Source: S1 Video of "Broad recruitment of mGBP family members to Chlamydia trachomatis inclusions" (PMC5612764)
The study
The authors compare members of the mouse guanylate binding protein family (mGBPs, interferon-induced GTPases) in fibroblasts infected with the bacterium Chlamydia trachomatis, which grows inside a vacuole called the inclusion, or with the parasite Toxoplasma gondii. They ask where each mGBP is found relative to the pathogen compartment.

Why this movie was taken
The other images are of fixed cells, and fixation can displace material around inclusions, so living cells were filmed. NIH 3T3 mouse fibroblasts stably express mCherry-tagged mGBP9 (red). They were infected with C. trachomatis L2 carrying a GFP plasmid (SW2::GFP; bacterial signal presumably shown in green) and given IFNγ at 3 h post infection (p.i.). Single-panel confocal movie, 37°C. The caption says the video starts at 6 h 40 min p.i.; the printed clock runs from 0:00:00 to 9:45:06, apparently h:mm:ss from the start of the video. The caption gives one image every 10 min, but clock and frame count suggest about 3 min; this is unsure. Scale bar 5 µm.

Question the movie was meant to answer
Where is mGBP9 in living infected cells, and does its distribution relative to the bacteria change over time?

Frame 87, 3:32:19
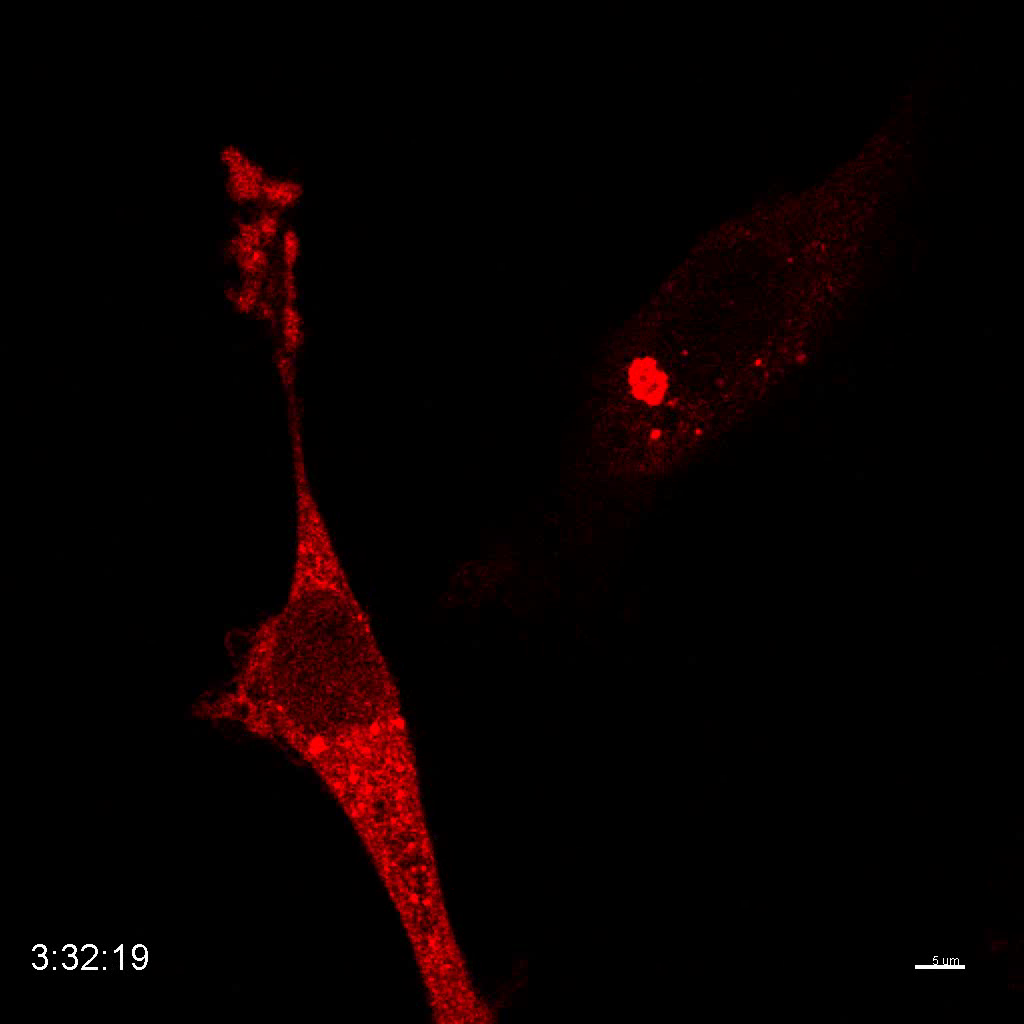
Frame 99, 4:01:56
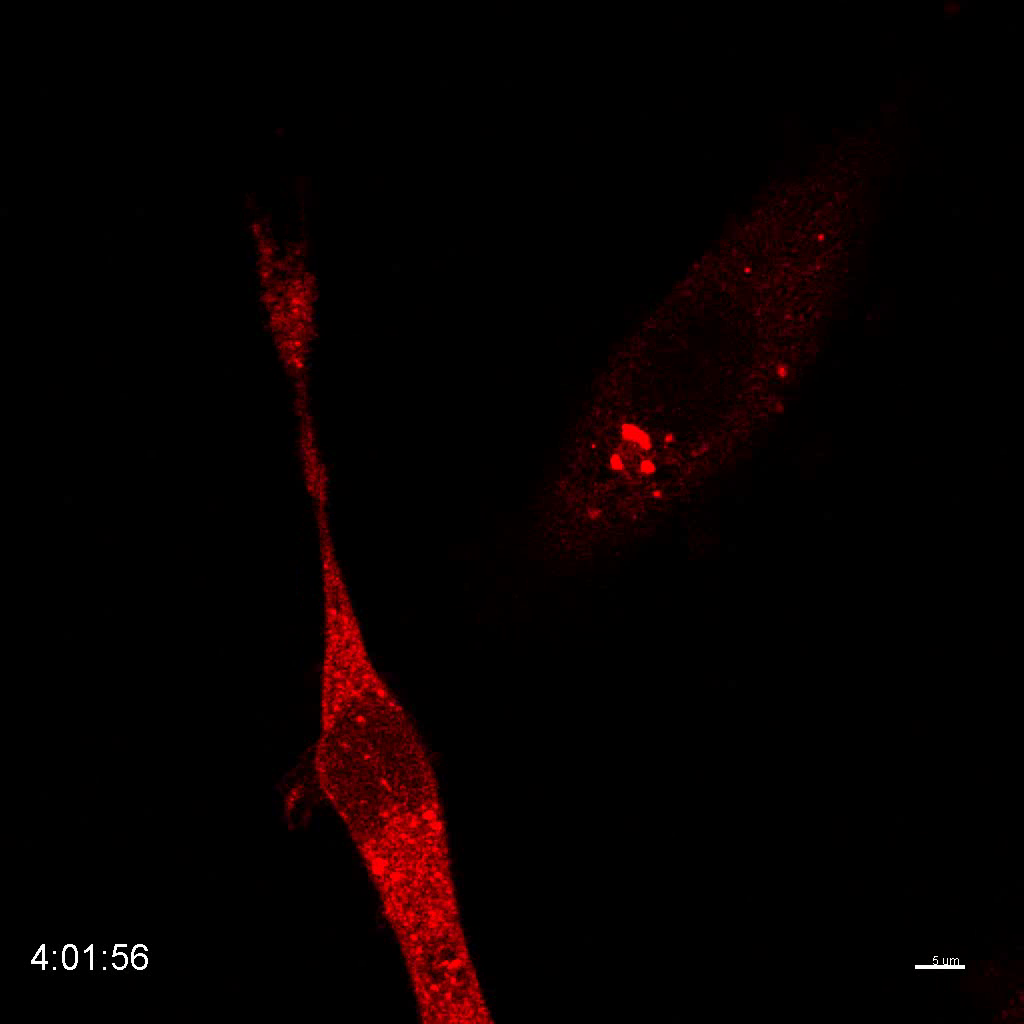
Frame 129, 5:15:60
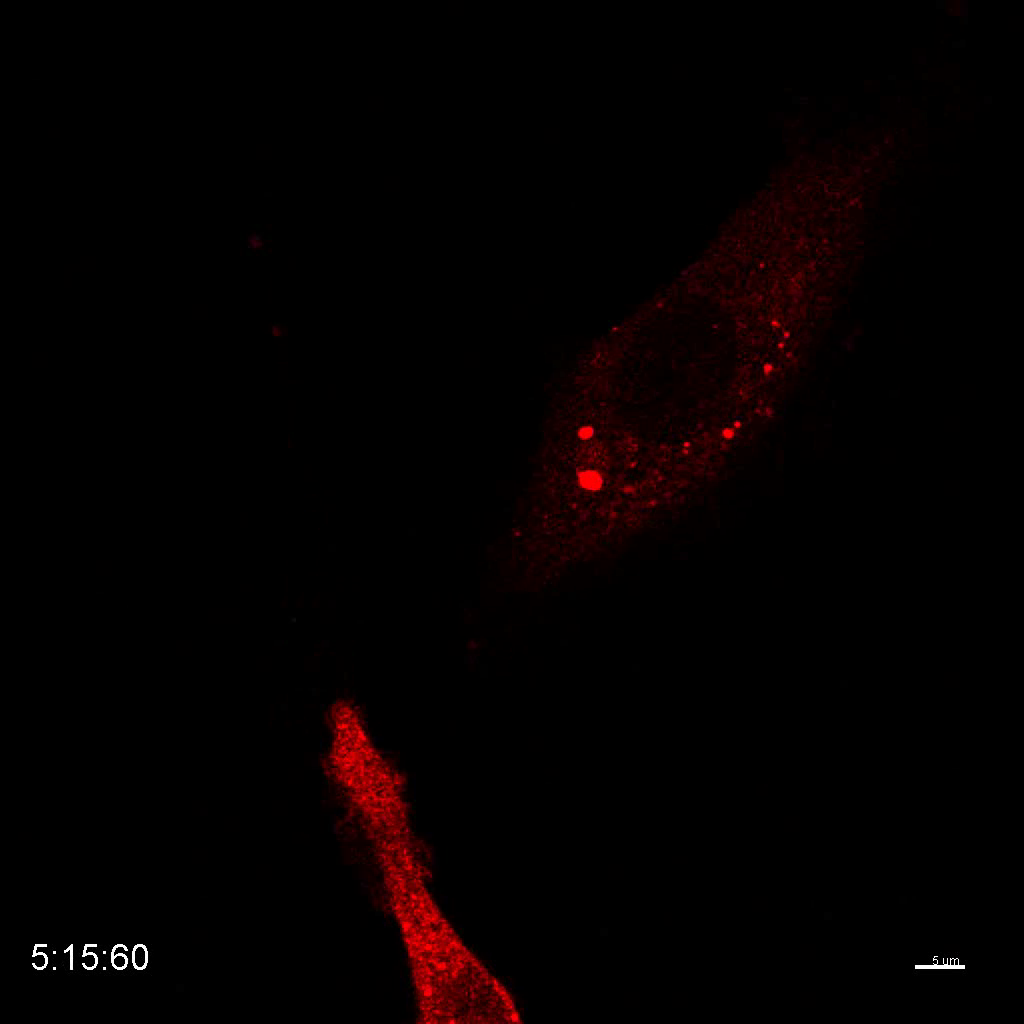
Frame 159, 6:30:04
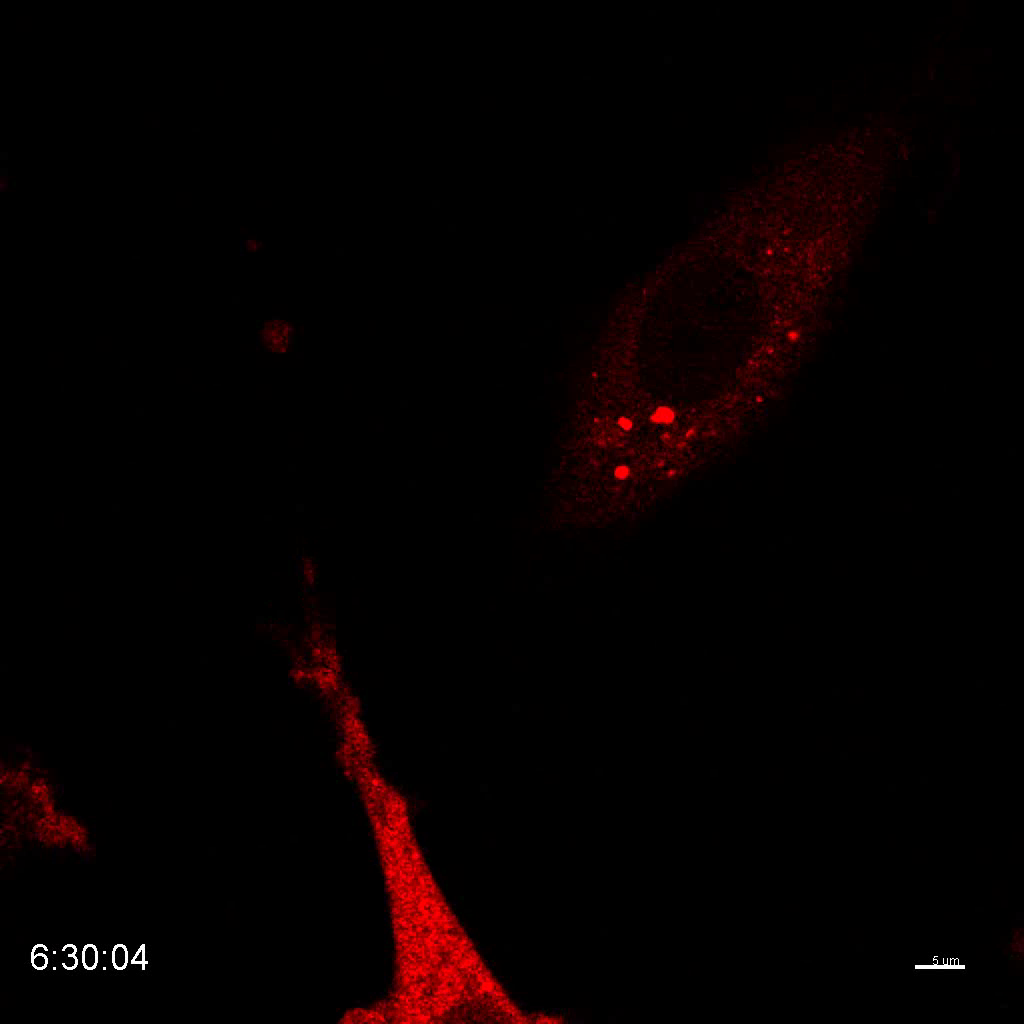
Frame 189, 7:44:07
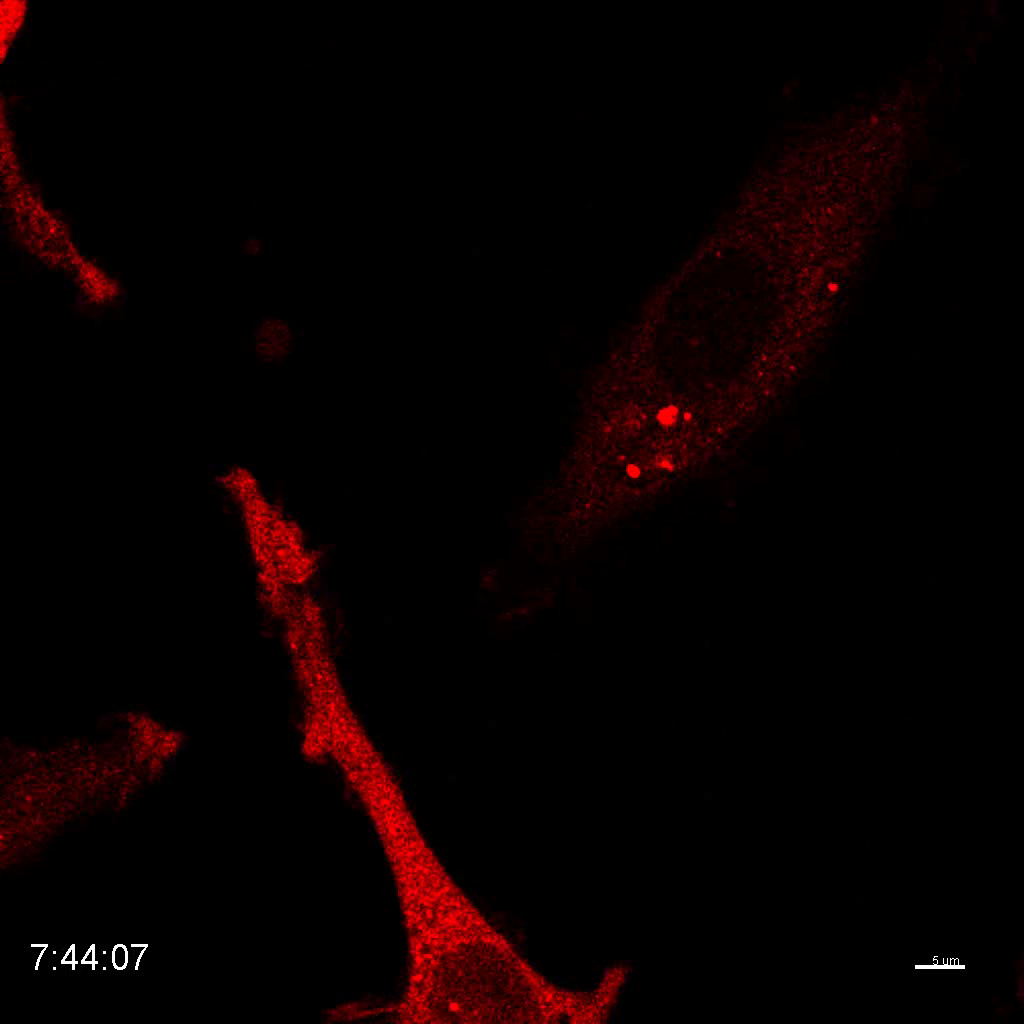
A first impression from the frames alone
An mGBP9-positive core outlasts its ring by more than three hours. Seen: the ring's centre is not empty. It stays roughly twice as bright as nearby cytoplasm, first with patches on its edge, then with two bodies on opposite sides (5:15), then with bodies lying beside it, and is still distinct near 7:22. The cell's ordinary holes exclude mGBP9. Inference: the compartment may have a permeable or broken membrane that lets mGBP9 in, may enclose engulfed cytoplasm, or may be covered by a thin coat above and below the focal plane. Detachment of bright patches while the interior persists would be an unusual sequence for a targeted vacuole.

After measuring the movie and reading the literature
Dim defence-protein patch stays after coat leaves
In the one cell where it could be followed, a bright coat of the defence protein mGBP9 broke away from a chlamydia compartment while a faint, filled patch of red signal stayed for about five more hours, and in the single late image where the bacteria can be checked the patch lies on them.

First the limits. This is one compartment in one cell, there is no second movie, and the controls that would tell mechanism (free mCherry, GFP-only bacteria, z-stacks, FRAP) do not exist here. Permeability is untested.

Mouse cells attack chlamydia by coating its vacuole with interferon-induced GTPases. Here a compartment gains a brilliant mGBP9 coat that breaks into blobs. The authors say the accumulation disappears at about 12 h. The first reader noticed that the ring's centre stays dimly positive.

That is confirmed. The movie has 60 distinct images, ten minutes apart. In 34 of 34 from f102 to f235 the brightest region outside the bright bodies is this patch: over five hours, longer than claimed. At fixed positions, 29 of 34 images could be scored and all lie at or above the 98th percentile of brightness. It is about 3 µm wide and filled rather than ring-shaped. It survives when the nearest body is 2.5-4 µm away.

Three measurements limit this. Elsewhere in the same cell the brightest disc can reach 1.76-2.20 times the median, so 'twice as bright' is not proof by itself; 22 of 34 patch values exceed that range, none of the last nine. By local contrast the patch is the strongest place in only 14 of 29 images, or 12 of 29 after excluding nuclear and edge positions, though at or above the 97th percentile. Wider masks leave few images. The case rests on brightness, shape and continuity together.

Fig 4 shows the bacterial channel that the movie omits. It tests the late patch in one image, f227: bacteria lie within 0.7 µm of it, and the bright bodies show no visible bacteria. That makes 'a different structure' unlikely.

Before the coat, bacteria lie within about 1.1 µm of the brightest mGBP9 region in both images that Fig 4 lets me check. But that region stands out by local contrast in 0 of 8 images, so it may be ordinary perinuclear cytoplasm. I withdraw it as a firm finding.

S3 Fig shows free GFP excluded from an inclusion, so a filled signal is notable. A leak alone would not give twice the cytosol. Binding inside, several packed vacuoles, crowded membranes, and crosstalk remain open.

The nearest opened paper films mGBP2 entering Toxoplasma vacuoles; shedding of GBP2 by living parasites is also filmed. What is left is one chlamydia-mGBP9 example in which the bright coat goes and a dim pool stays. The source's 'disappearing' fits the bright coat; the text does not mention the dim remainder.

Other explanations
1. Lateral blur from bright bodies: ~5%. For: bodies saturated and adjacent at f98-130; the wide mask leaves few scored images. Against: ~2x signal persists when they are 2.5-4 µm away, with a defined 3-µm edge.
2. Thin coat above and below focus: ~15%. For: no z-stack, pinhole unknown. Against: simulated shells give centre/rim 0-0.56; measured core excess is ~1.24 of rim. Centring on the maximum and averaging soften this.
3. GFP crosstalk or bacterial autofluorescence in red: ~12%. For: overlies bacteria wherever checked (3 images); no GFP-only control. Against: GFP signal very faint.
4. Dense perinuclear cytoplasm, ER or Golgi: ~20% for the late patch, ~50% for the pre-coat patch. For: equal or higher local contrast elsewhere in 17 of 29 late and 8 of 8 early images (light mask). Against, late only: sharp edge, one moving object in 34 of 34 images.
5. Damaged or permeable compartment admitting mGBP9: ~30%, overlapping the best reading. For: filled; free GFP and mGBP2-C586S are excluded from the inclusions shown in S3 Fig (1 cell each). Against: leakage alone gives ~1x, not ~2x; possibly dim before the coat; untested.
6. Late patch is another structure: ~10%. Against: stepwise tracking and GFP at f227.

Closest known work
Nearest opened: PMC4786432 (passages). mGBP2 on T. gondii vacuoles may stay >16 h, pass into the vacuole space, or follow its disruption, with cytosolic mCherry flowing in. Same: a mouse GBP inside a pathogen compartment, live. Differs: parasite, mGBP2, protein moves onto the parasite, no coat departure leaving a dim interior.
PMC5612764 (source, opened): same movie, reports the transient bright coat only.
PMC10973475 (opened, passages): live T. gondii shed GBP2 from vacuoles when iNOS is inhibited. Same: coat loss with a surviving pathogen; no residual interior signal in the passages read.
PMC6974569 (opened, passages): mGBP7 enters vacuole and parasite.
PMC2629126 (opened, passages): IRG-coated vacuoles rupture, parasite then host cell die; here the host cell is still present at the end of the movie.
PMC5156299 (opened, passages): its introduction says IRG-dependent ubiquitination and p62 bring GBPs to C. trachomatis inclusions, which rupture.
PMC2643846 (opened, passages): Irga6 reroutes inclusions to autophagosomes.
PMC3681737, PMC3895038: search results only. PMC4611635: requested, not available.
Left as new: one example, with mGBP9 and chlamydia, of a bright coat leaving while a dim filled signal stays with bacteria.

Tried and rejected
My first version said a similar patch existed before the coat; new tests gave 0 of 8 by local contrast, so this is now tentative. Brightness ratio as proof: rejected, because the same cell gives 1.76-2.20x elsewhere. Local-contrast test across all positions includes nuclear-edge and cell-edge positions that inflate it; excluding them raised the late patch only to top in 12 of 29. The bright neighbour is a poor control: saturated and full of bodies (1.85-4.9 by contrast). Lateral blur and thin shell disfavoured. mCherry spill into the GFP channel rejected at '16h10' only. Repeated frames reduced to one per block. Figure coordinates were read by eye because figure pixels could not be loaded. Patch positions were hand-marked after seeing the images, not blind.

